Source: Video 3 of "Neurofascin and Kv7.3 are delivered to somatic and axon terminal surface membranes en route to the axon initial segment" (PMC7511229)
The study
The authors express tagged Neurofascin186 (Nfasc186), a transmembrane protein of the axon initial segment, in cultured cortical neurons from newborn rats, and use live imaging, photobleaching and photoconversion to study how it reaches that part of the axon.

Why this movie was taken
To track one pool of the protein after marking it in the axon terminal. Neurons express Nfasc186 fused at its C-terminus to Dendra2, which changes from green to red when irradiated at 405 nm. The axon terminal was irradiated; magenta appears to be the converted (red) form. Two neurons are shown: top, without nocodazole (controls received DMSO); lower, with nocodazole (20 µM for 1 h beforehand), which disrupts microtubules. In each panel the irradiated terminal is taken to be the large bright area at the right; it is not labelled. White arrows mark positions in the distal axon. Wide-field imaging, one frame every 30 s; the printed clock runs from 0 to 14 min. Scale bar 5 µm.

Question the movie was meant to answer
Where is the photoconverted signal over time after conversion at the terminal, and does nocodazole make a difference?

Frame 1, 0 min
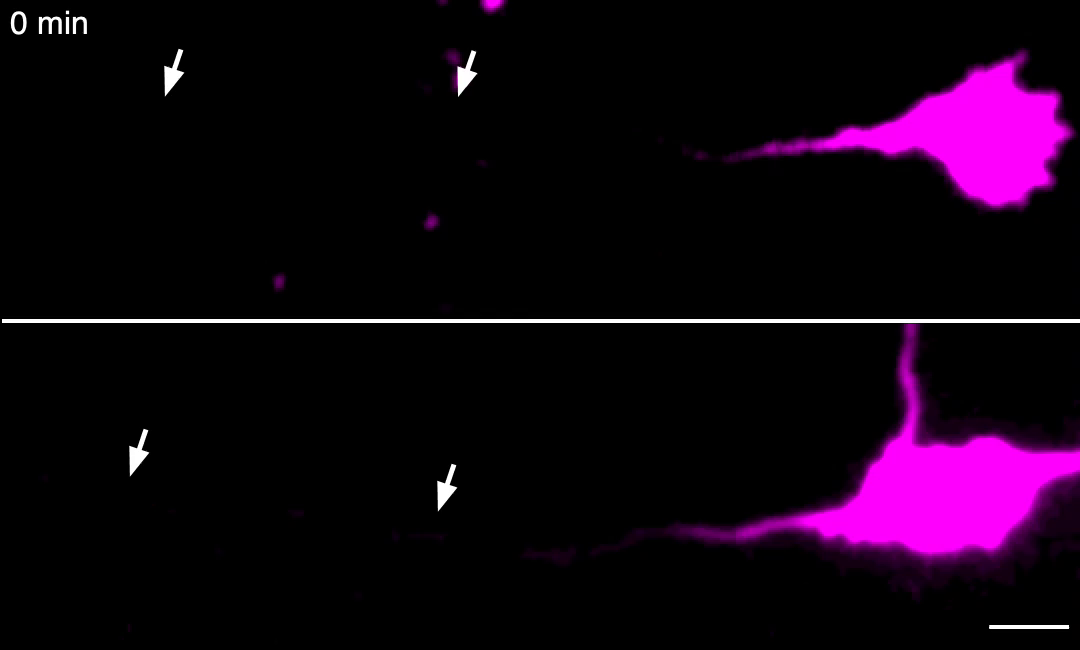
Neurofascin186 is a membrane-spanning adhesion molecule that the neuron concentrates at its axon initial segment, where other work shows ankyrinG binds its cytoplasmic tail and anchors it. Newly made protein can travel in vesicles that motors haul along axonal microtubules; once in the plasma membrane, unanchored molecules can diffuse laterally. Marking the terminal pool asks whether protein from the far end of the axon can travel back toward the cell body, and by which route. If it returns in dynein-driven carriers, losing microtubules should stop it; if it diffuses in the membrane, nocodazole should matter much less.

At time zero, both neurons hold most of their converted Nfasc186-Dendra2 in the irradiated swelling, which is saturated, so modest losses there would be hidden. The protein tapers into the adjoining axon over roughly 15–20 µm, probably through stray conversion light or spread during irradiation. The distal axon at the arrows is essentially unmarked in the control, with at most a trace near the closer arrow in the nocodazole-treated cell, whose swelling also carries converted protein into other processes. Each axon must therefore be judged against its own starting gradient. Isolated spots away from the control axon cannot be assigned to the terminal pool.

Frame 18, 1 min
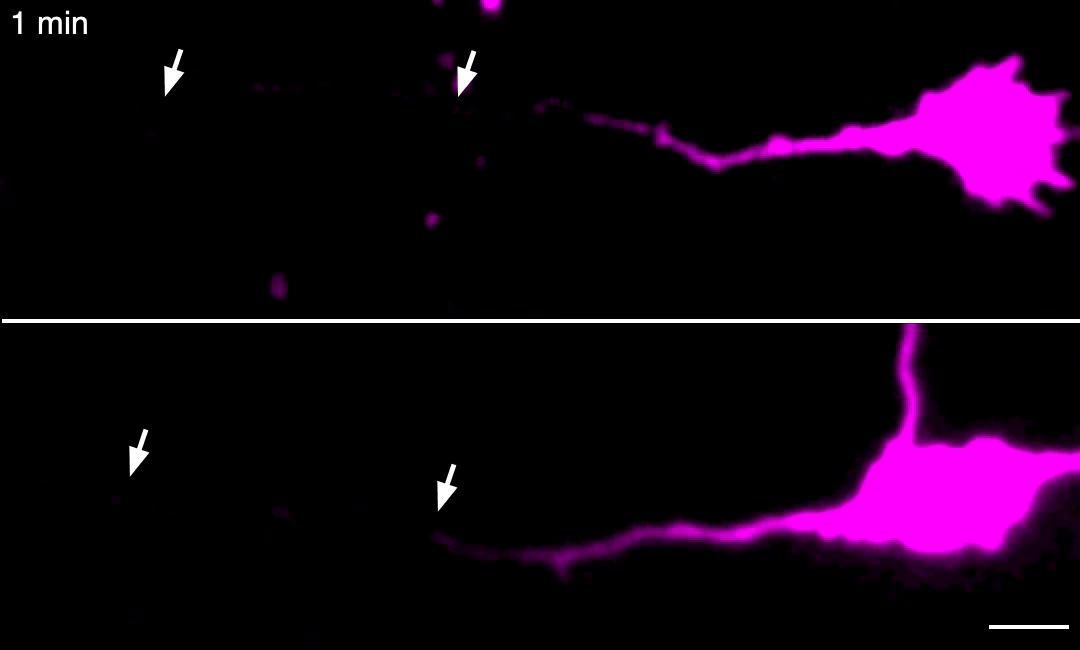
Within about a minute and a half, converted Nfasc186 moves out of the terminal and back along the axon in both neurons, so the route does not visibly depend on intact microtubules, at least early on. In the control, the continuous edge advances roughly 9 µm toward the cell body, to within about 5 µm of the closer arrow, and faint separate patches already lie beyond that arrow. In the nocodazole-treated axon it advances about 6 µm, to just below its closer arrow, and the stretch behind it brightens. A second process leaving the treated swelling also brightens, so protein spreads out along more than one path. These distances depend on display threshold and different starting gradients, so they are not a comparison of speeds.

Both axons fill as a gradient fading away from the terminal, which is what lateral diffusion in the plasma membrane would give. In this study's faster imaging, retrograde Nfasc186 vesicles run at about 1.9 µm/s, enough to cross the visible axon in roughly one 30 s interval, so they could easily be missed here. The control's patches could be such cargo, or varicosities.

The control terminal also remodels finger-like protrusions, so it is probably a living growth cone.

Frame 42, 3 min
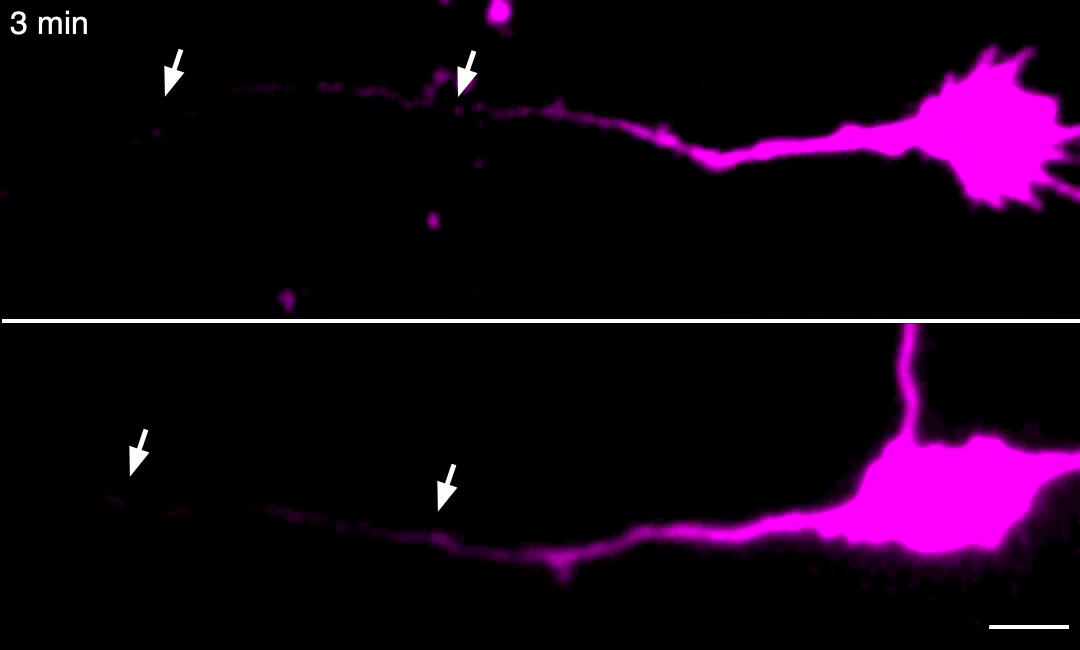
Converted Nfasc186 keeps spreading from the terminal toward the cell body in both neurons, so the retrograde route continues without intact microtubules. In the control, the gradient now crosses the closer arrow, and faint beaded protein reaches about 15 µm beyond it, with one or two weaker spots near the farther arrow. In the nocodazole-treated axon, a thin, continuous trail extends about 11 µm past its closer arrow, with only traces near the farther one.

The spread is gradual and the older stretches brighten behind it, as expected if molecules diffuse along the membrane from a large terminal reservoir. A brighter control spot near the farther arrow at about 2 min is missing from the next image, and a dimmer one lies about 1 µm away by 3 min. These may be passing carriers or one faint swelling that flickers, so some vesicular transport could add to diffusion there.

The control growth cone keeps reshaping its filopodia, while the treated swelling holds its outline.

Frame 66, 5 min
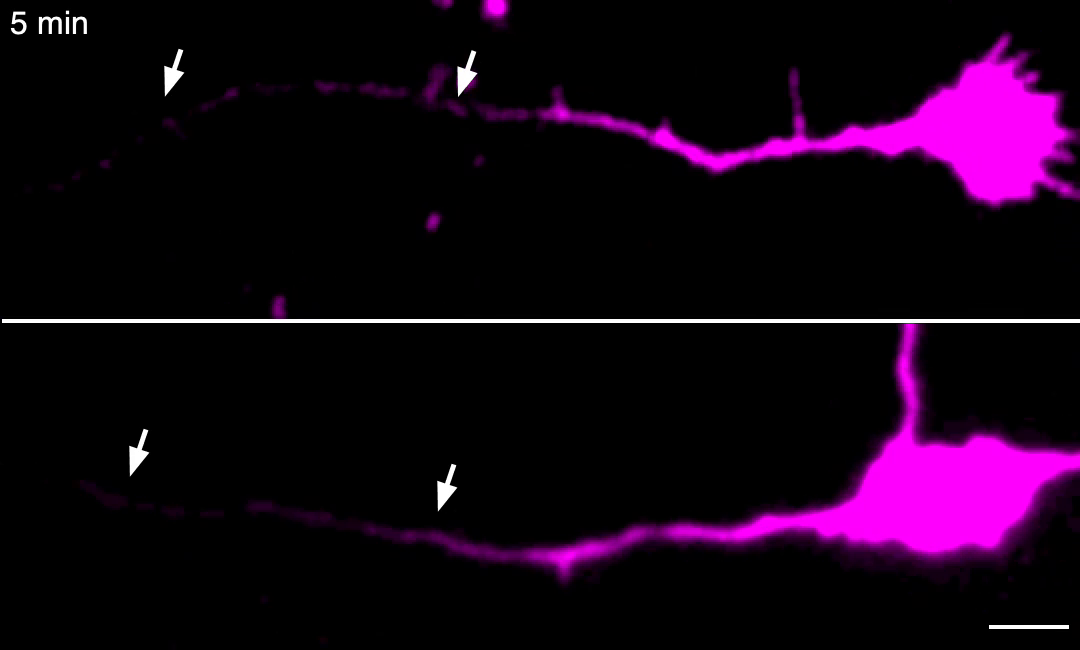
Converted Nfasc186 now spans nearly the whole visible stretch of both axons, so its return from the terminal continues without intact microtubules. In the control, a faint beaded trail runs about 9 µm past the farther arrow; in the nocodazole-treated neuron, a thinner, smoother trail passes its farther arrow by about 3 µm. Between the arrows, the protein has roughly doubled in both axons since 3 min. Both remain graded toward the terminal, as expected for lateral diffusion from a large membrane reservoir. Beads in the control leave room for some vesicular cargo or varicosities.

The control axon shaft also extends a new side filopodium, reaching roughly 4 µm within about a minute, and another nearby comes and goes. Converted protein enters the new one. Filopodia elsewhere are actin-filled and usually lack microtubules, so this supports a mobile surface pool.

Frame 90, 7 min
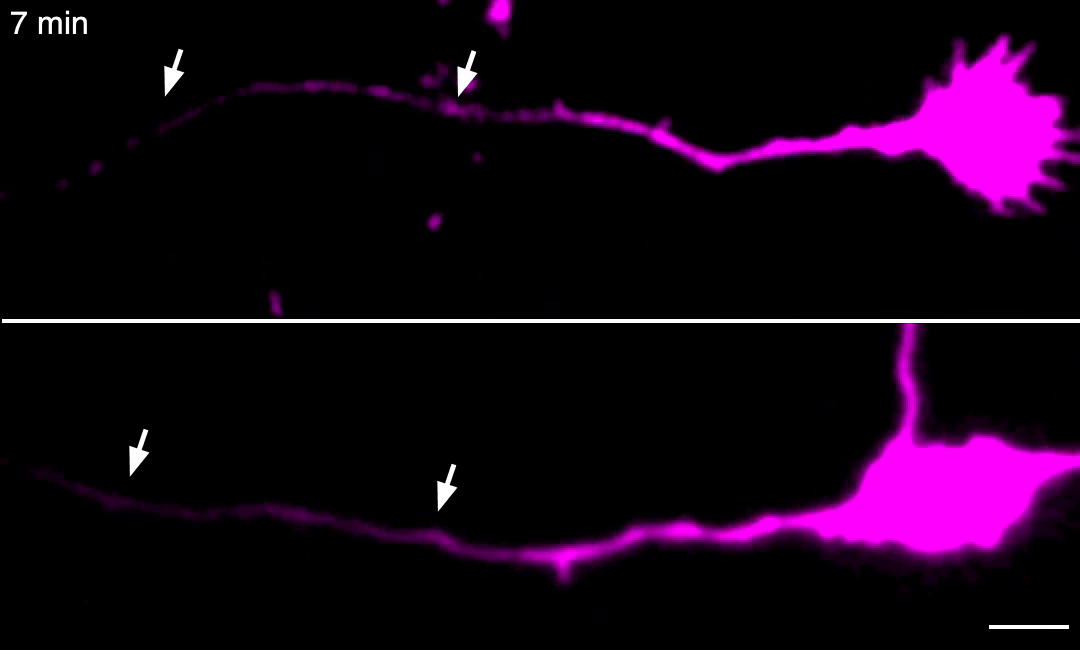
Converted Nfasc186 keeps feeding back from the terminal in both neurons, and the treated axon now shows that an almost unbroken track can fill without intact microtubules. Its faint, patchy stretch between the arrows becomes smoother and gains about half again in brightness, and the detectable trail extends about 6 µm past the farther arrow, with a trace at the field edge. The visible axon ends only about 8 µm past that arrow, so the trail cannot show whether the advance is slowing. The filling has covered tens of micrometres in minutes, far slower than the roughly 1.9 µm/s of retrograde Nfasc186 vesicles in this study's faster imaging, which argues against a synchronous wave of motor-driven carriers and fits diffusion better.

The control axon brightens even more between the arrows, but its dim protein beyond the farther arrow flickers and then reaches the field edge, so further advance cannot be measured. Its beads cannot be followed as moving carriers.

The control's side filopodium shortens progressively and is gone by 7 min, probably as its actin core disassembles and its membrane, with Nfasc186, rejoins the shaft. The growth cone still remodels its filopodia.

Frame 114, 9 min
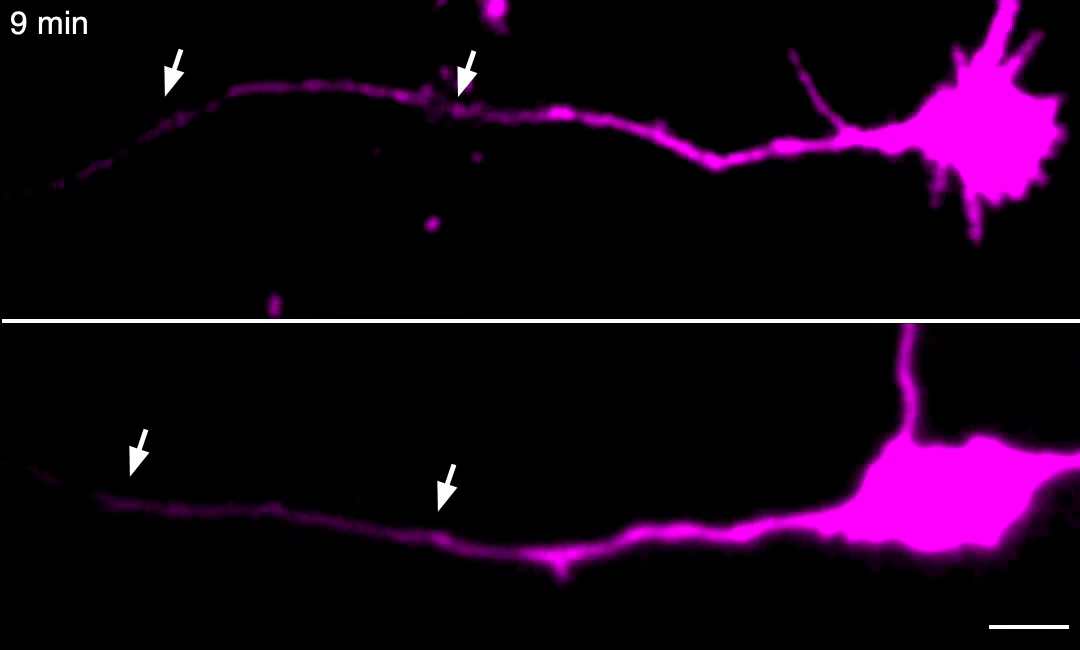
Converted Nfasc186 now reaches the field edge in both axons, so a leading edge can no longer be timed, but the protein is still accumulating behind it. Between the arrows, the control gains roughly a third and the treated axon about a quarter since 7 min. Beyond the farther arrow, the control's faint beaded trail also strengthens; the treated axon's weakest part probably does too, though it fluctuates widely. Continued filling of the far stretches is what a diffusive pool supplied by a large terminal should give, with or without intact microtubules. One bright bead on the control axon, on the terminal side of the closer arrow, stays in place throughout, so it is probably a varicosity or filopodium stub, not travelling cargo.

The control shaft also grows a new filopodium near the growth cone, where the previous one had been withdrawn, reaching about 6 µm within roughly a minute. Its base ends about 3 µm closer to the cone while its tip hardly moves, suggesting that it slid along the shaft, though a replacement is possible. Converted protein occupies it along its length, again fitting a mobile membrane pool. The growth cone shortens its forward filopodia and extends protrusions at its sides, including a thick one leaving the field. The treated swelling stays still, perhaps because of nocodazole, but one cell cannot show that.

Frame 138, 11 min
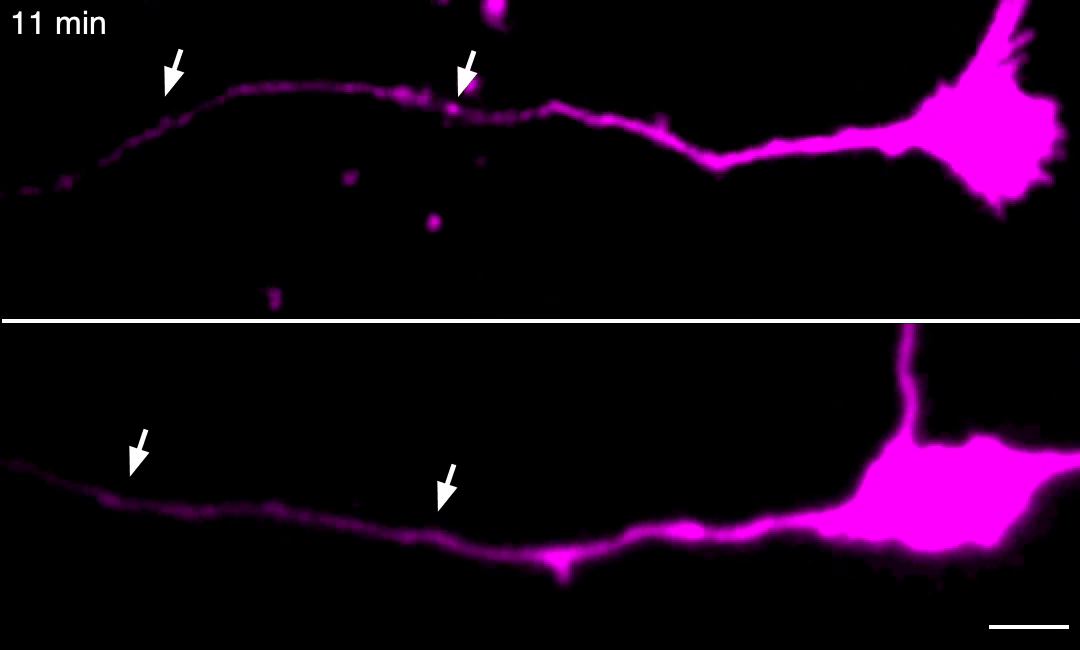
Converted Nfasc186 keeps accumulating in the far parts of both axons while the gradient still falls away from the terminal, with or without intact microtubules. In the control, the beaded stretch beyond the farther arrow roughly doubles in brightness and becomes more continuous, whereas the part between the arrows gains only about a tenth. The treated axon gains a similar tenth between its arrows; beyond the farther one, flicker hides any small rise. The control's distant stretches catching up after nearer ones have slowed fits diffusion from a reservoir, though the saturated terminals hide how much protein they have lost.

The control shaft withdraws its filopodium over about a minute, first shortening, then becoming a stub and merging with the shaft, probably returning its Nfasc186 to the axonal membrane. The growth cone briefly puts out forward filopodia and pulls in its lower ones. Just beyond the closer arrow, the axon shows a side process about 3 µm long, whose tip meets the place where a faint spot sat off the shaft a minute or so before. The spot then lies nearly 6 µm from the base as the link fades, so it is probably the bulbous tip of a process too thin or out of focus to see all the time.

The fixed bead has now flattened into the shaft, which favours a filopodium stub over a lasting varicosity.

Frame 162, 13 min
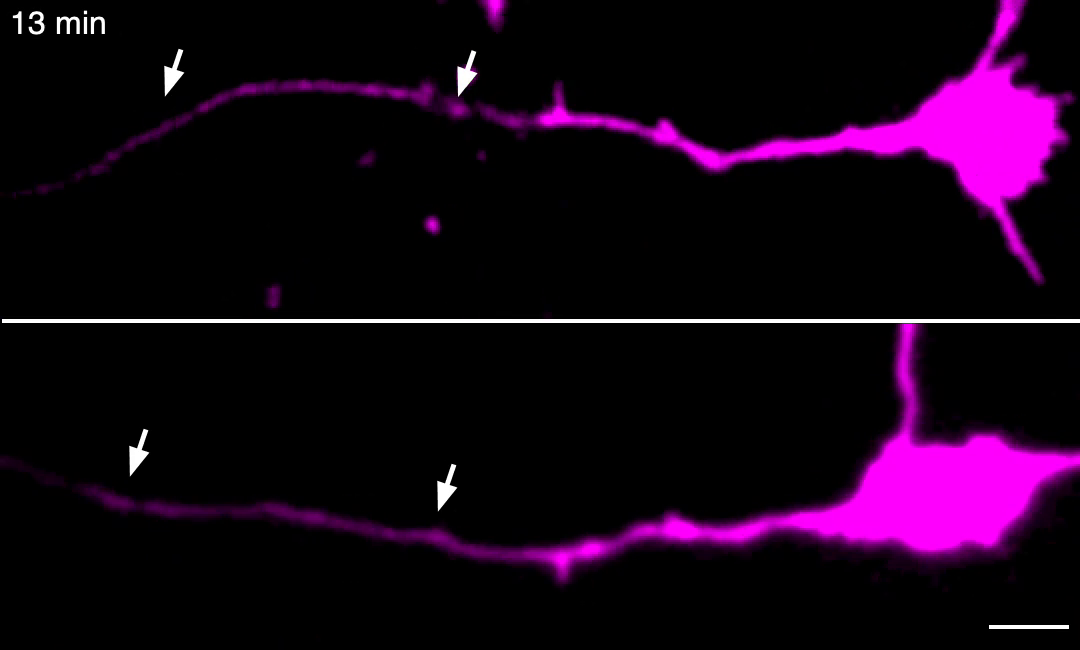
Converted Nfasc186 continues to build up slowly along both axons, which stay graded away from the terminals. Between the arrows, the control gains about a quarter and the treated axon about a sixth over these two minutes, while the weak stretches beyond the farther arrows change little more than their flicker. The treated axon keeps its smooth track, so losing microtubules has not visibly prevented the protein from reaching or staying in the distal axon. One cell per condition cannot exclude a modest effect on rate.

The control growth cone extends a new process from its lower side: a tip of about 1 µm becomes a thick stub, then thins as it reaches nearly 6 µm within roughly a minute, and then stalls. Actin assembly at the tip probably drives this, with Nfasc186-bearing membrane supplied by the cone. The thick protrusion leaving the field narrows.

The control shaft also raises a filopodium about 2 µm long on the terminal side of the closer arrow, where the fixed bead had been, so that bead probably marked a site of repeated protrusion. Converted protein fills it, again fitting a mobile surface pool. The suspected bulbous tip off the shaft dims, then brightens again, still without a visible link to the axon.

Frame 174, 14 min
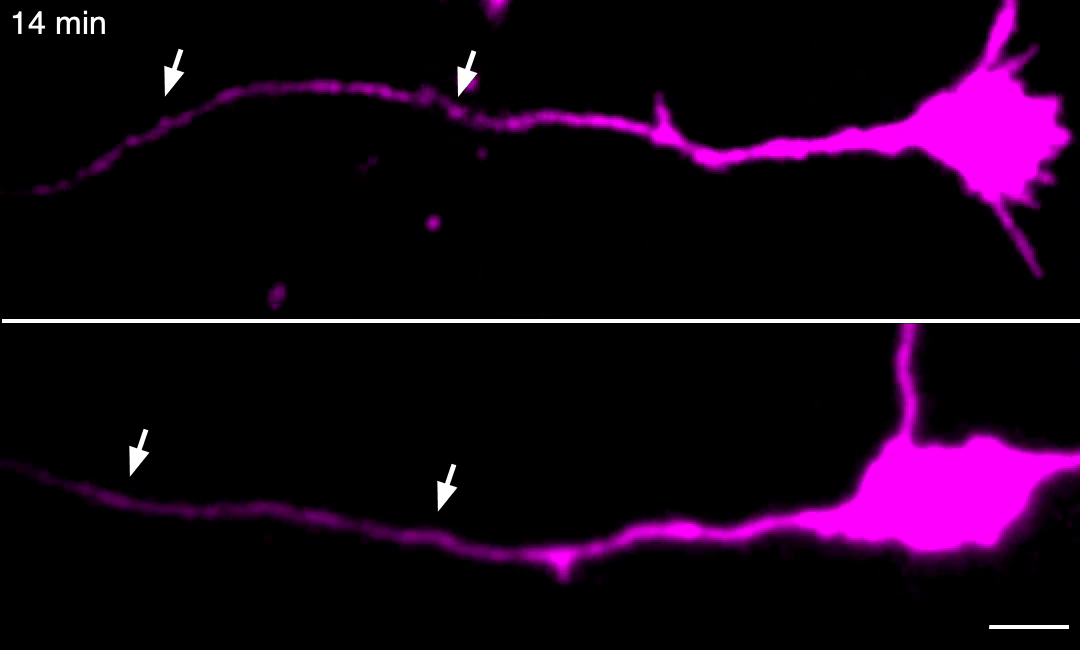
Converted Nfasc186 ends the movie spread along more than 50 µm of distal axon in both neurons, still graded away from the terminal and with at most a slight gain this minute. Over the movie, half-filling moves along each axon at only about 5–6 µm/min, some 20 times slower than the retrograde Nfasc186 vesicles in this study's faster imaging. If all of it is diffusion, the later filling of the far stretches needs roughly 0.5–2 µm²/s in either axon. That is fast beside the median 0.09 µm²/s of the related NrCAM in growth cones (PMC5977936), so display scaling may inflate it or some carriers may add to it. Nocodazole has not prevented the return, so intact microtubules appear dispensable for most of it. One cell per condition cannot exclude a slower rate or a minor vesicular share.

The control shaft withdraws its 2 µm filopodium within about 30 s, then raises another of about 2.5 µm from a small bump nearer the growth cone, and converted protein fills it. The cone's lower process thins and dims without much shortening, probably holding less membrane, while short filopodia sprout beside it.

The treated shaft flattens a small bump but keeps its short spur, so its surface is not wholly static.

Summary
Neurofascin186 is a transmembrane adhesion protein. Marked at the axon terminal, it can return toward the cell body by motor-driven transport along microtubules or by lateral diffusion in the plasma membrane. At 0 min, converted protein fills both terminals and tapers into the adjoining axon, leaving the distal stretch nearly unmarked. By 1 min it has spread along both axons, and by 3 min a graded track crosses the closer arrow in each, with faint patches farther on. By 5 min faint protein lies past the farther arrow in both, and by 7–8 min it reaches the field edge, over 50 µm of axon. The far stretches then keep brightening, more slowly, to the end. Half-filling moves at about 5–6 µm/min in both axons, some 20 times slower than the 1.9 µm/s of retrograde Nfasc186 vesicles in this study's faster imaging. This fits diffusion from a large reservoir, at an effective 0.5–2 µm²/s, though saturated terminals hide their losses and the display may distort the profile. Meanwhile the control growth cone and shaft repeatedly extend and withdraw filopodia carrying converted protein, whereas the treated neuron largely holds its outline.

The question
Converted Nfasc186 spreads from the terminal toward the cell body, reaching past the closer arrow by 3 min, past the farther one by 5 min and to the field edge by 7–8 min, while remaining strongest near the terminal and still building up slowly at 14 min. The nocodazole-treated axon does the same on a similar timescale. The movie clearly shows that nocodazole does not block this return, but it answers only partly whether the drug changes it. One neuron per condition, different starting gradients and saturated terminals prevent comparison of rates. The movie does not show that microtubules were lost; in sensory axons, nocodazole at 30 µM for 1 h reduced the share of moving vesicles (PMC8289411). Carriers could cross the visible axon in about one 30 s interval, so a minor vesicular pool could be missed. Diffusion is favoured, not proven; it agrees with the high mobility of surface Nfasc186 on axons in other work (PMC8289411).

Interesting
1. Control shaft filopodia fill with converted Nfasc186 within about a minute, and they arise repeatedly from the same three places (5 and 8–9 min near the cone; 4 and 14 min; 5 and 12–13 min nearer the closer arrow). This suggests a mobile surface pool entering actin-based protrusions, and local sites primed for protrusion, perhaps by lasting actin patches. Fairly sure of filling and recurrence, less of surface location or cause. Test: label surface Nfasc186 with an extracellular antibody, track single molecules, and co-image actin.

2. The control growth cone and shaft remodel throughout, while the treated neuron mostly keeps its outline and a short spur, raising only brief small bumps. Microtubule loss might suppress protrusion: in hippocampal growth cones nocodazole slowed actin treadmilling from about 4.7 to 1.7 µm/min (PMC5575062). But the cells may simply have differed. Low confidence. Test: image the same neurons before and after nocodazole, with actin and tubulin reporters.

3. The control track looks beaded, the treated one smoother, and early bright spots ahead of the gradient are stronger in the control. These could be microtubule-dependent carriers, membrane clusters or varicosities; one bead proved to be a filopodium site, and none could be followed as moving. Low confidence, since dim signal also looks patchy. Test: faster imaging with an endosomal marker and a membrane marker, with and without dynein inhibition.

